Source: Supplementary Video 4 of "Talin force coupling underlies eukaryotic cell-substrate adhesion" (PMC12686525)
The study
The authors compare talin-A (TalA) of the amoeba Dictyostelium discoideum, which lacks canonical integrin receptors, with mammalian talin-1, and test its role in attachment, migration and force transmission.

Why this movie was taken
It is a live recording of where TalA is in moving amoebae. The cells lack their own TalA and express TalA-TS, TalA with a YPet-HP35-mCherry tension sensor inserted between its head and rod domains. Green is presumably the sensor's YPet, so it reports TalA location, not force; grey is presumably transmitted light. Cells lie on a coated plastic dish under agarose in a folic acid gradient, whose direction is not marked; live Dictyostelium imaging was confocal, at room temperature. Single panel. The printed clock runs from 00:08 to 15:52, probably min:s (units not printed), or about 4 s per distinct frame if continuous. The caption says "videos", so more than one recording may be joined. Scale bar 5 µm.

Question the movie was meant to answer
Where is TalA in the cell, and does its distribution change over time as the cell moves?

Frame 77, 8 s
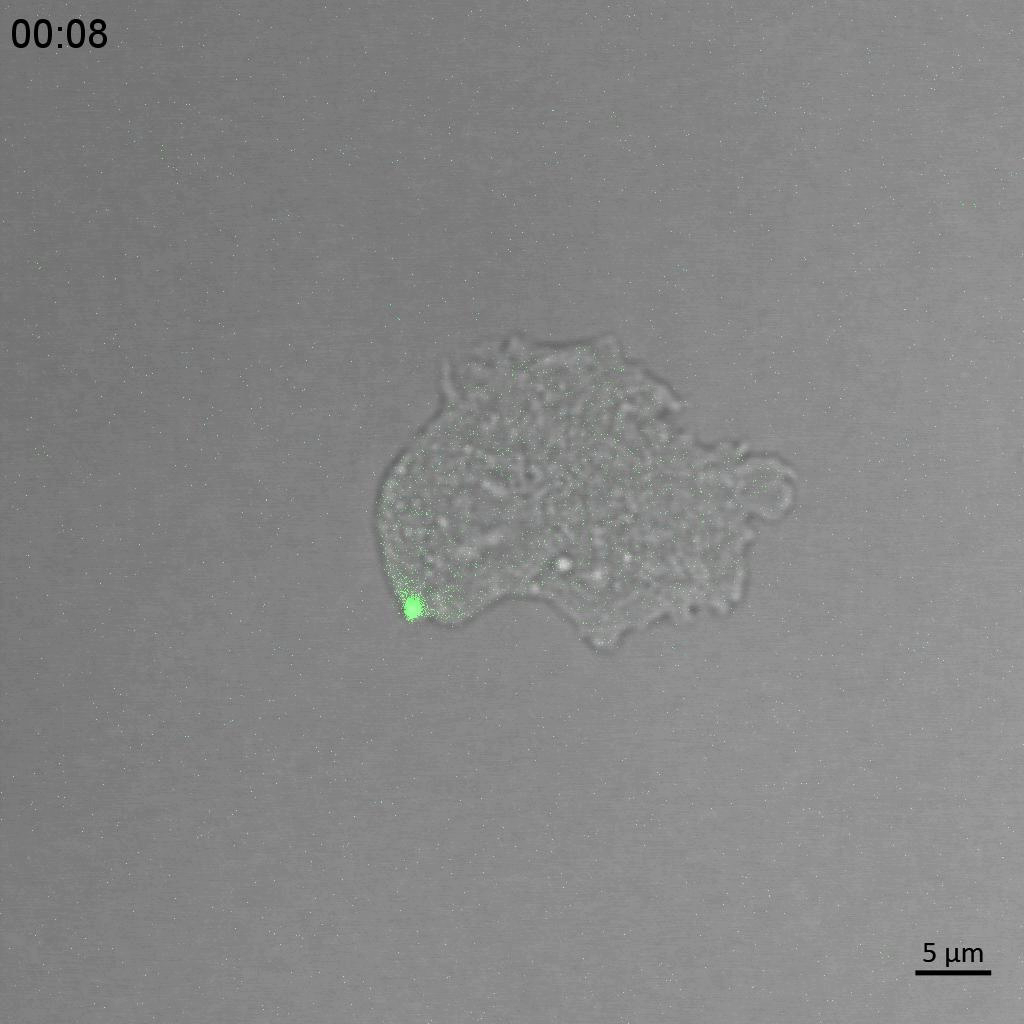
This Dictyostelium amoeba crawls by extending actin-rich protrusions and using myosin II contraction to retract its rear. TalA is an adaptor: its head binds membrane proteins and its rod binds actin, so it can link the cortex to the membrane and substrate even without canonical integrins. In other Dictyostelium work, TalA accumulates at the rear cortex, where it helps keep membrane and cortex coupled during retraction. Here TalA-TS is the cell's only TalA, and its YPet signal shows where the protein gathers, not how much force it bears. The movie asks whether that site shifts as the cell moves.

The cell is spread to about 28 by 20 µm, probably flattened by the agarose. Its TalA is already strongly polarised: one patch about 1.5 µm wide sits at a corner of the periphery, with weak signal trailing into the adjoining cytoplasm and little above background elsewhere. The patch lies at one end of a smooth, convex margin, while the opposite side is scalloped and carries a rounded lobe, possibly a pseudopod or bleb, without visible TalA enrichment. The patch could mark a contracting tail, a persistent adhesion or an aggregate of the sensor. One frame gives no direction of travel, so front and rear remain unassigned.

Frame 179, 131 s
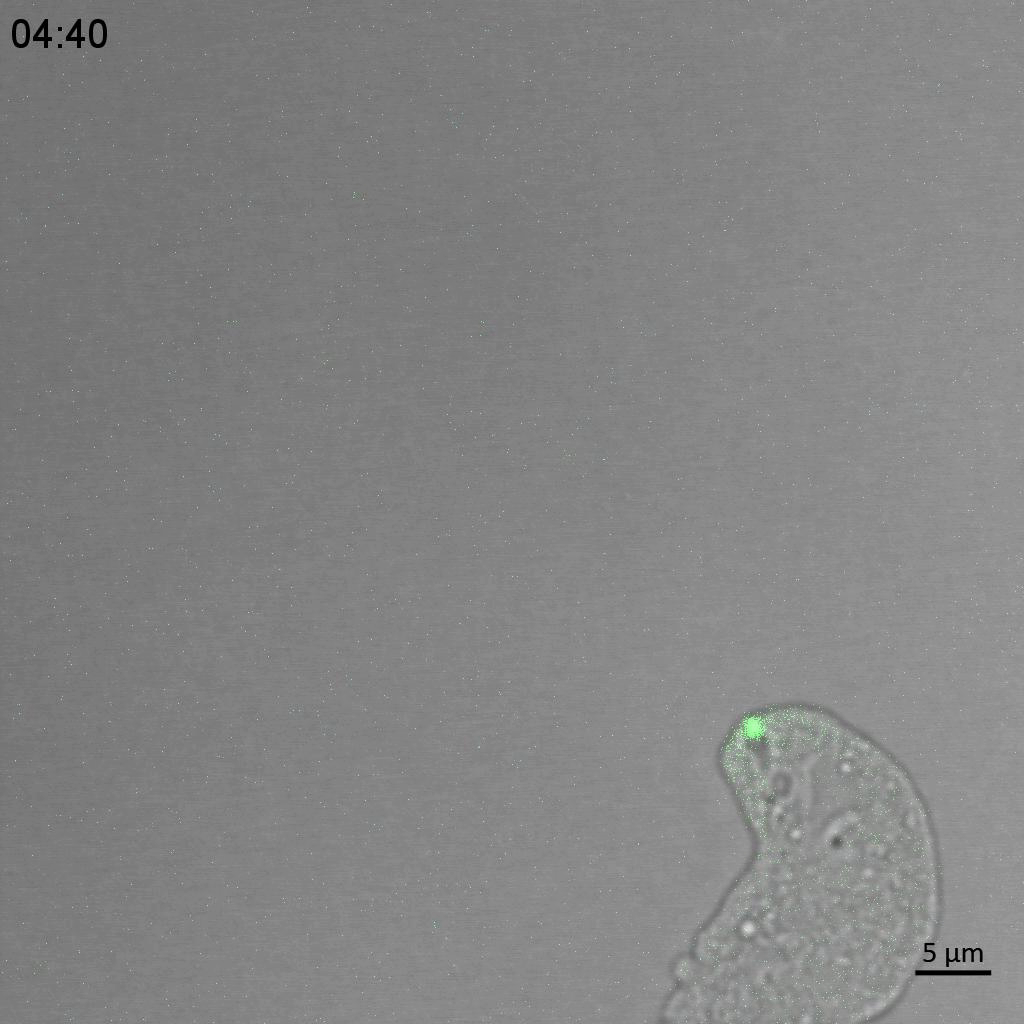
The amoeba now has a clear polarity: it crawls away from the TalA patch, so the patch marks the rear and the scalloped side the front. By the printed clock, about 4.5 minutes have passed. Broad, ragged protrusions, probably driven by actin assembly, split and compete: by 01:36 the front has forked into several lobes. The losing side lobe, still ragged at 02:24, is smooth by 03:12 and has become part of the rear, probably through myosin II contraction.

TalA stays in this rear through the turns, with a faint halo along the adjoining cortex and no comparable patch in the visible protrusions. The absorbed lobe leaves it on the flank of the rear rather than at its apex, and it slows to about 3–4 µm/min around 03:00. It ends about 24 µm from its start, after a path of about 34 µm, ruling out one adhesion fixed to the substrate. The patch is not rigid: it widens along the cortex at 02:08 and again around 03:44–04:08. TalA may therefore be coupling the contracting cortex to the membrane here, although a loose, passively carried cluster remains possible.

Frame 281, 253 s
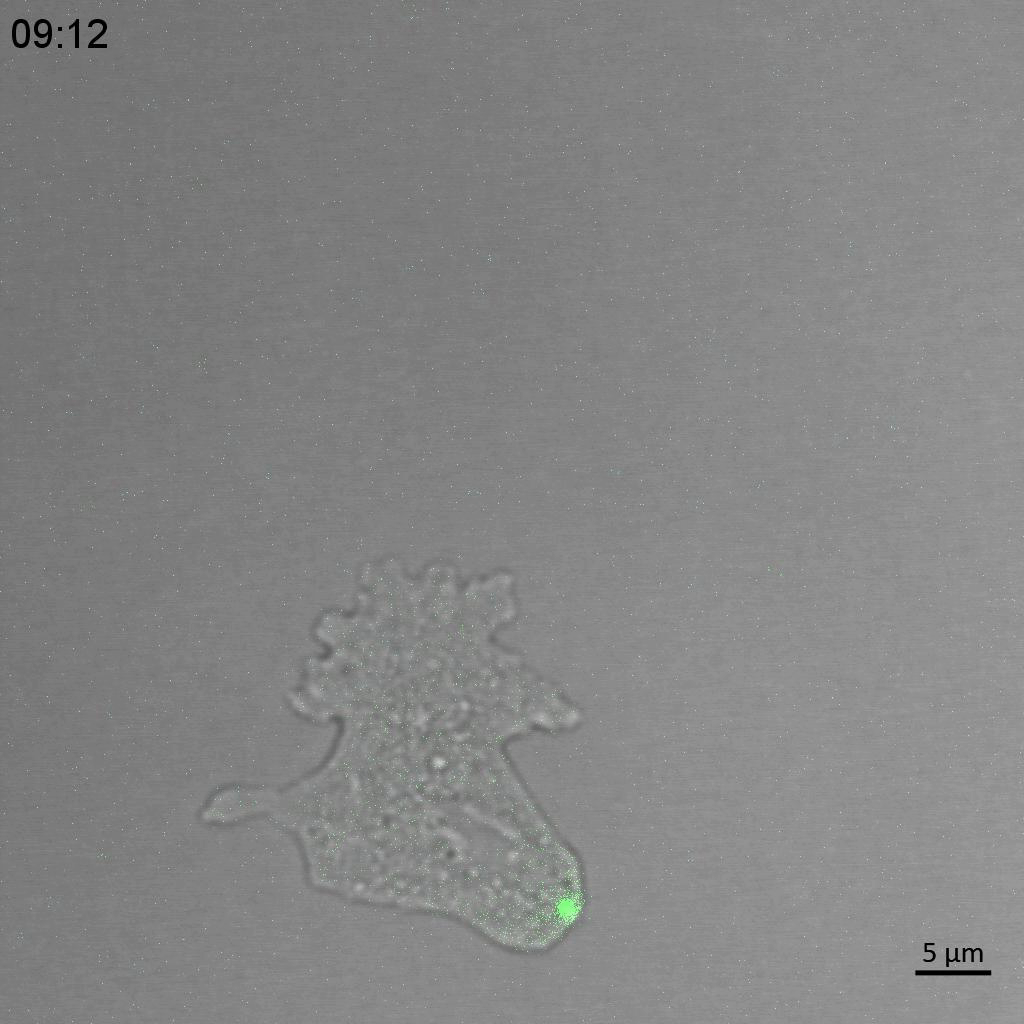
The amoeba makes a U-turn without giving up its tail. The front steers through about half a circle and the TalA-marked rear follows the bend, so polarity is turned rather than reversed. Part of the cell leaves the field, but by 06:08 ragged lobes emerge beside the rear and head back the way the cell came. At 08:32 the front is forked. By 09:12 the lobe leading back into the open field dominates, and the other branch has thinned into a narrow side projection, which shows no TalA enrichment. Competing actin-driven protrusions probably set the new heading.

The TalA patch travels roughly 37 µm along this curve and stays at the rear, but not at a constant pace: it runs at about 12 µm/min from 05:30 to 06:20, then slows to about 4 µm/min around 07:20, when it lies at the edge of the field. While it moves fastest, TalA spreads into a flattened cap on the cortex about 3 µm long; at 09:12 it is compact again. This favours a deformable, cortex-associated pool over a rigid aggregate, probably coupling membrane to contracting cortex, though neither its turnover nor force is shown.

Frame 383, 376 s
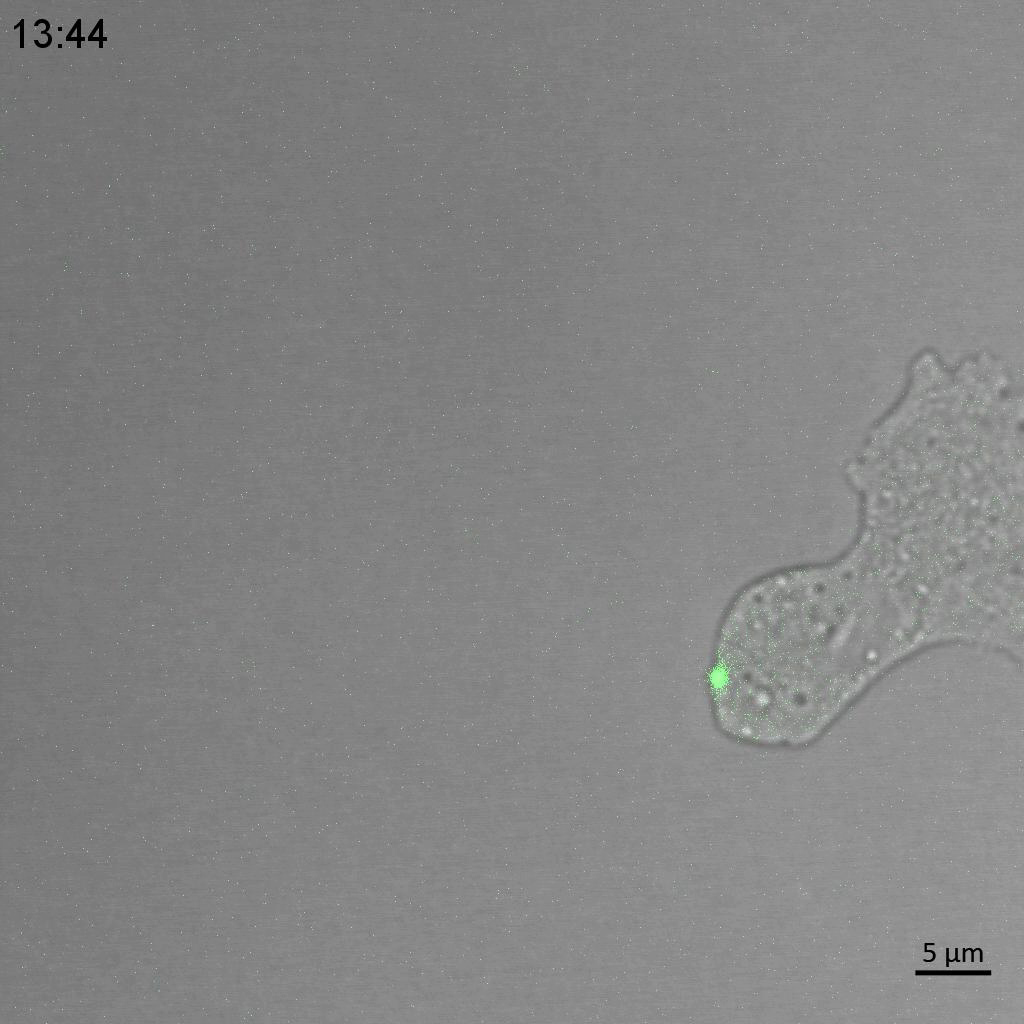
The amoeba turns again by promoting a side protrusion to leader, and TalA reaches the new tail tip only after a delay. The front that dominated at 09:12 loses out: by 10:40 the side lobe is the ruffled front and the old one is a smooth bulge, probably because actin assembly shifted between them. The narrow projection is also absorbed. The TalA patch is left on the flank of the rear lobe and slows to about 4 µm/min. Between 11:28 and 12:16 the unlabelled rear margin retracts past it, leaving it at the apex. Retraction therefore does not need a bright TalA patch at every site.

From 12:16 the tail is drawn to a point at the patch, and TalA spreads over the tip as it surges to about 12–13 µm/min. Strong local contraction fits this better than simple adhesive drag, though a slipping attachment cannot be excluded. Meanwhile the front forks: one ragged branch is still active at 12:24 but smooths by 12:56 and is absorbed, while the other leads. The tail rounds by 13:44, after the patch has averaged about 9 µm/min. No comparable patch forms in the visible fronts, and the final front is partly out of view.

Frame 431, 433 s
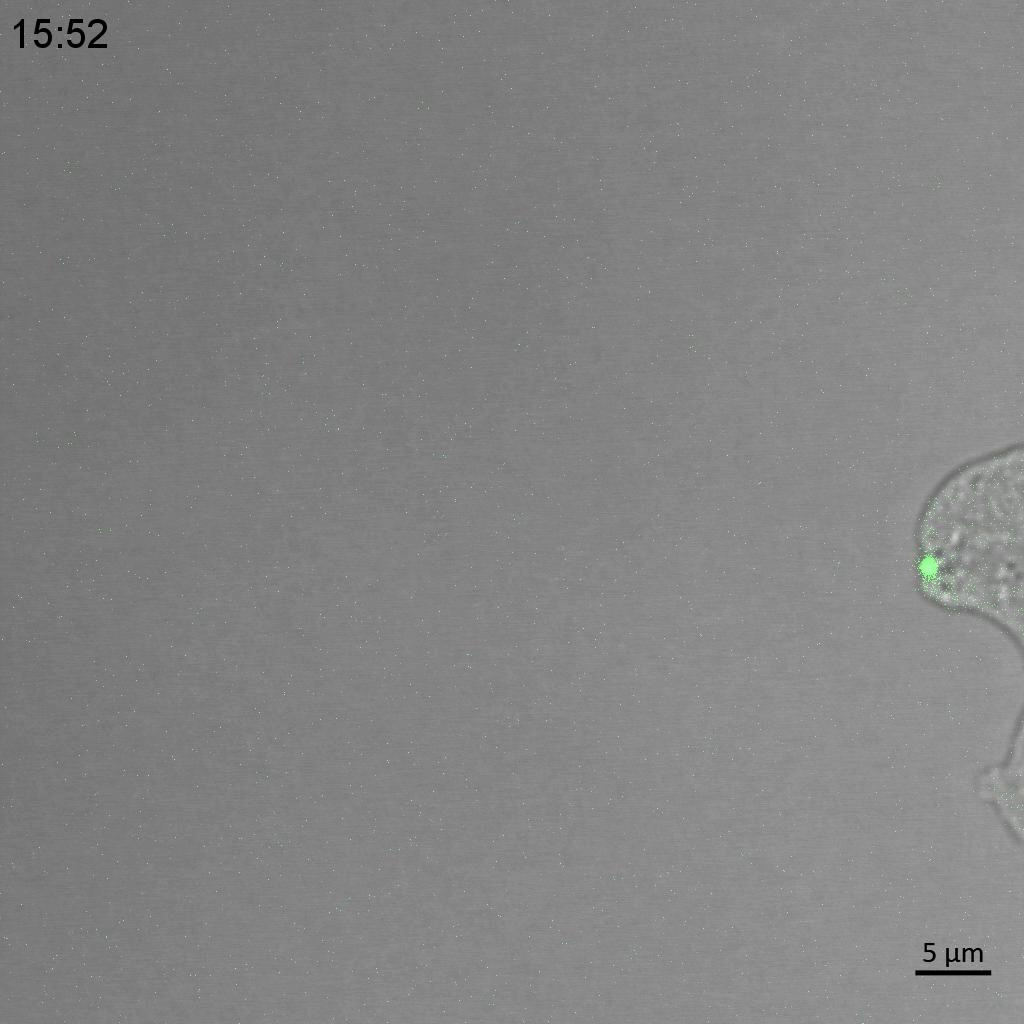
The amoeba empties its tail into the body while the TalA patch rides along with the retracting rear. The rear lobe shrinks, and its neck is gone by 15:12, probably because myosin II contraction pushes cytoplasm forward. The ruffled side protrusion meanwhile smooths into a rounded flank, and a ragged extension appears on the opposite side from 14:48, lengthening by 15:52. Actin assembly has probably shifted sides again.

The tail draws to a point at the patch at 14:48 and then rounds, as it did around 12:16 to 12:56. That recurrence suggests the TalA site coincides with local contraction or adhesive drag, without showing which. The patch covers about 16 µm, slowing from roughly 8–9 to 5–6 µm/min as the tail rounds.

TalA's place in the cell is therefore stable: it stays at or near the rear cortex through every turn, with no comparable patch in any visible front. Much of the front is now out of view, and neither force nor turnover can be read from YPet alone.

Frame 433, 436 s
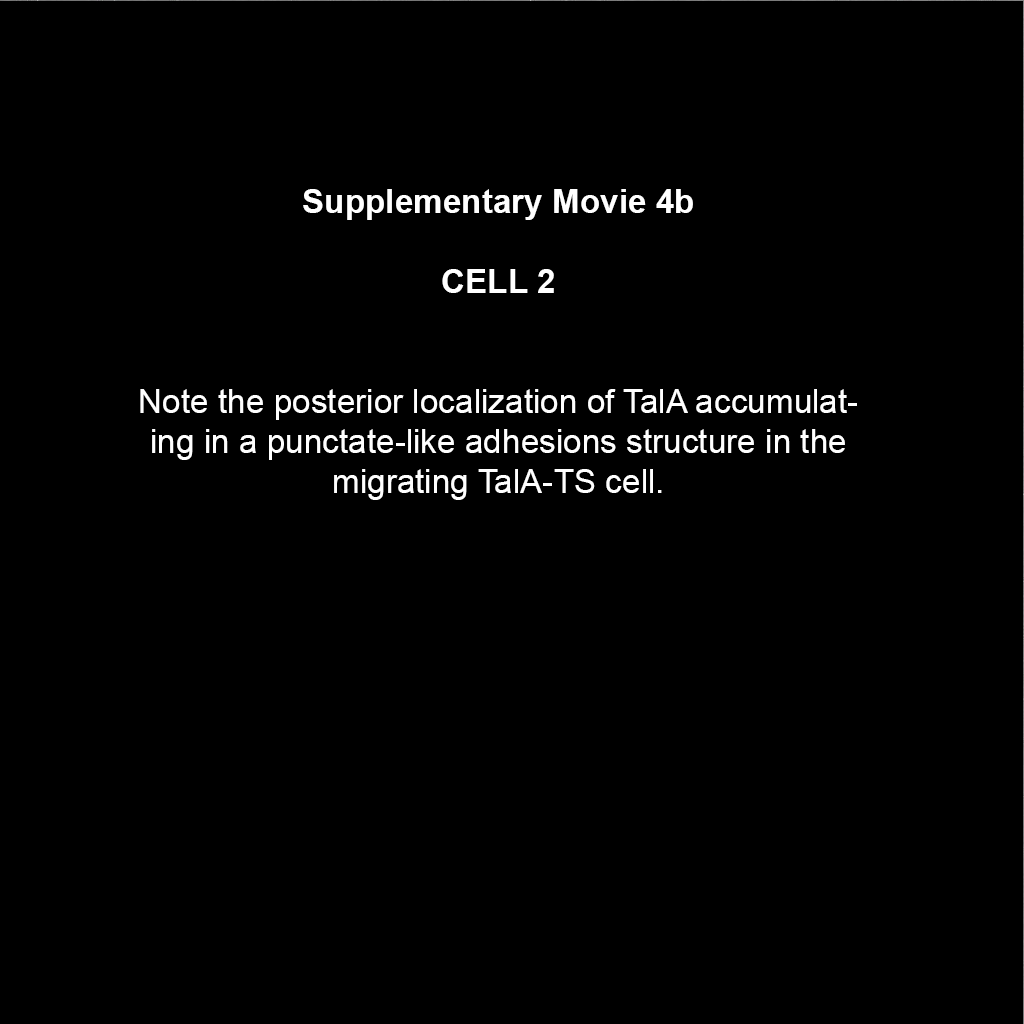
The first amoeba's recording ends here, and a title card introduces a second TalA-TS cell, so no cell behaviour is visible and nothing that follows continues the same cell's history. The card states the authors' reading: TalA accumulates at the posterior in a "punctate-like" adhesion structure. The first cell supports the posterior, punctate part, since its patch stayed at or near the rear through every turn. Adhesion is less certain: the patch travelled with the cell, so any attachment would have to slide or be continually rebuilt, for instance as TalA links the retracting actin cortex to membrane proteins touching the substrate. YPet location alone cannot separate that from membrane–cortex coupling without substrate attachment, or from a carried sensor cluster.

Cell 2 will test whether one rear patch is a repeatable feature. A patch that pauses on the substrate while the body advances, then releases, would favour adhesion; steady co-movement with the tail would leave the alternatives open.

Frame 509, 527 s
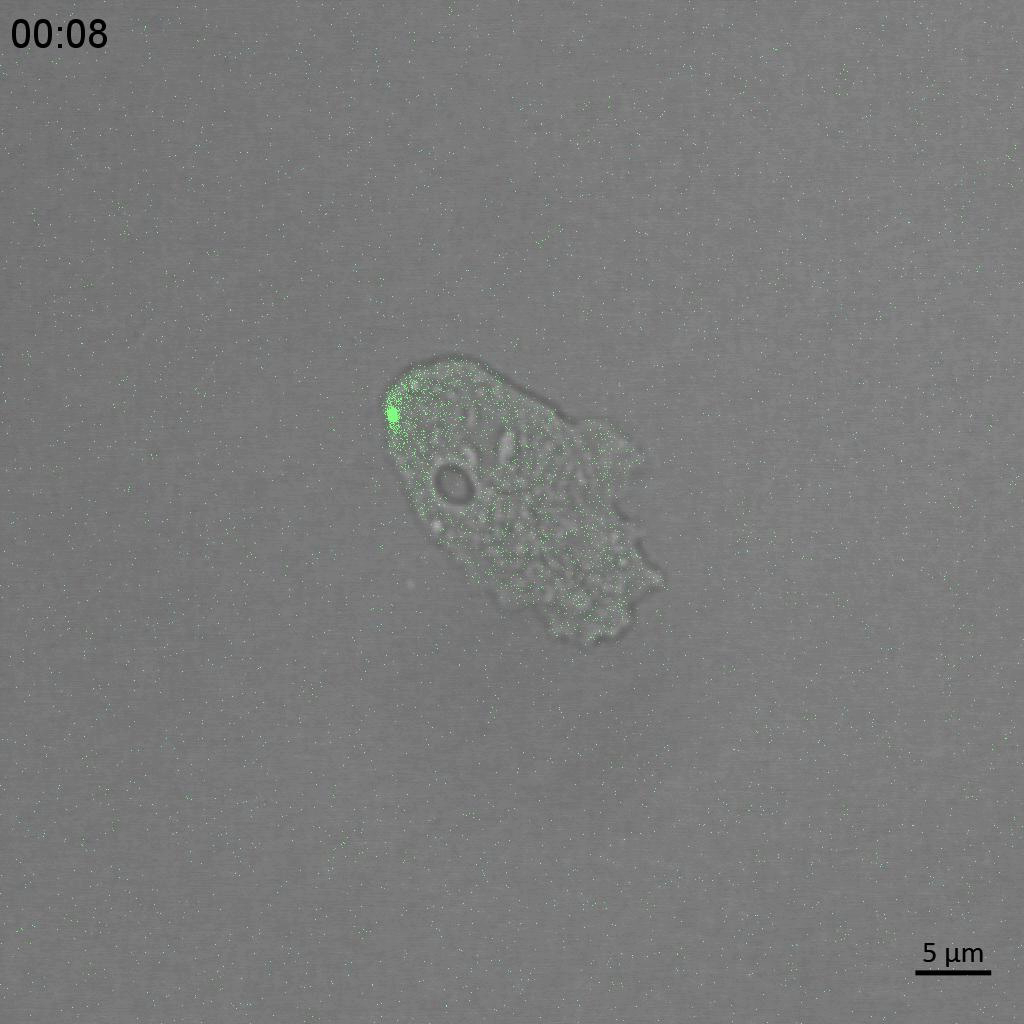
The second amoeba starts out already polarised like the first, with its TalA concentrated at one rounded end. That repeats the single-patch pattern in an independent cell, so it was not a quirk of cell 1. The cell is about 22 µm long and 12 µm wide. Its smooth, convex end is probably the contracting rear. The opposite end is ragged, with small lobes and a separate side protrusion, probably built by actin assembly. The clock has restarted at 00:08, and one frame cannot confirm direction.

The TalA patch is a short streak pressed along the cortex, about 2–3 µm long and 1 µm wide. Weaker signal grades along the adjoining margin for several micrometres, and sparse signal fills the cytoplasm without visible enrichment at the ragged edge. This cortical gradient suggests TalA recruited to a rear domain, with the streak its densest part, although an aggregate beside it is not excluded.

The round vacuole towards the presumed rear is possibly a contractile vacuole, which expels water and in other work lies at the rear of migrating Dictyostelium (PMC9344532); its lack of TalA enrichment sets the patch apart from it.

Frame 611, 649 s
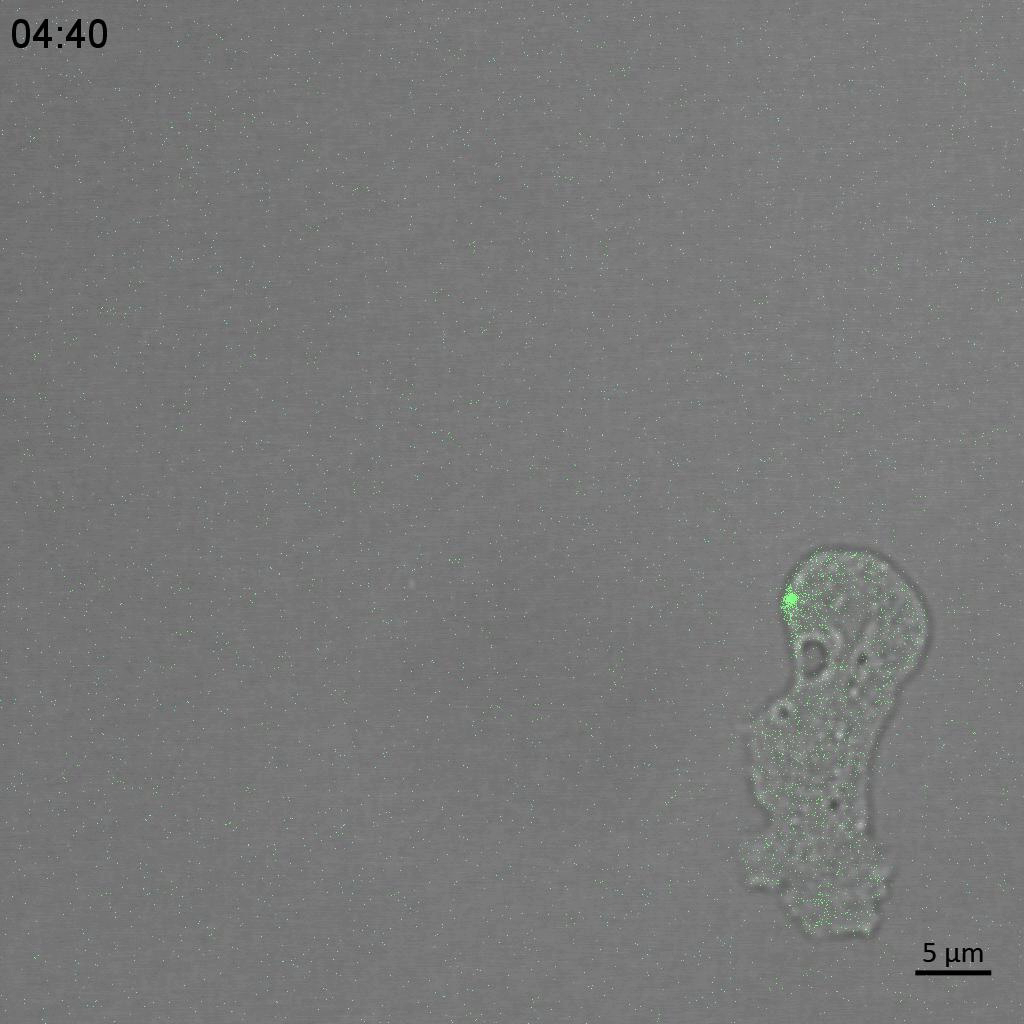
The second amoeba repeats the first one's steering: a side protrusion takes over as front and TalA follows with the tail. The smooth TalA-marked end is confirmed as the rear. The front forks by 01:12, and by 01:36 one branch has won while the other has rounded into a new rear lobe beside the patch. A second switch follows: a ragged branch grows from 02:48 and dominates by 03:52, probably as actin assembly shifts, and the old front becomes the next rear lobe, with TalA on its flank at 04:40.

Each switch changes how TalA moves and spreads. At the narrow tail tip it forms a cortical cap and moves fast, about 11 µm/min near 01:20 and 8 µm/min near 04:00. Left on the flank of a new rear lobe, it shrinks to a compact punctum and slows to about 2 µm/min, at 01:44–02:24 and again from 04:24, while the front keeps advancing. Transient adhesive drag could explain this, but so could contraction shifting to other parts of the cortex. At 03:52 weaker TalA fills the shrinking tail knob around the patch, suggesting a rear-enriched pool, although a thicker knob could add signal.

The vacuole collapses at 00:24 and, after refilling, within 8 s at 04:00, supporting a contractile vacuole.

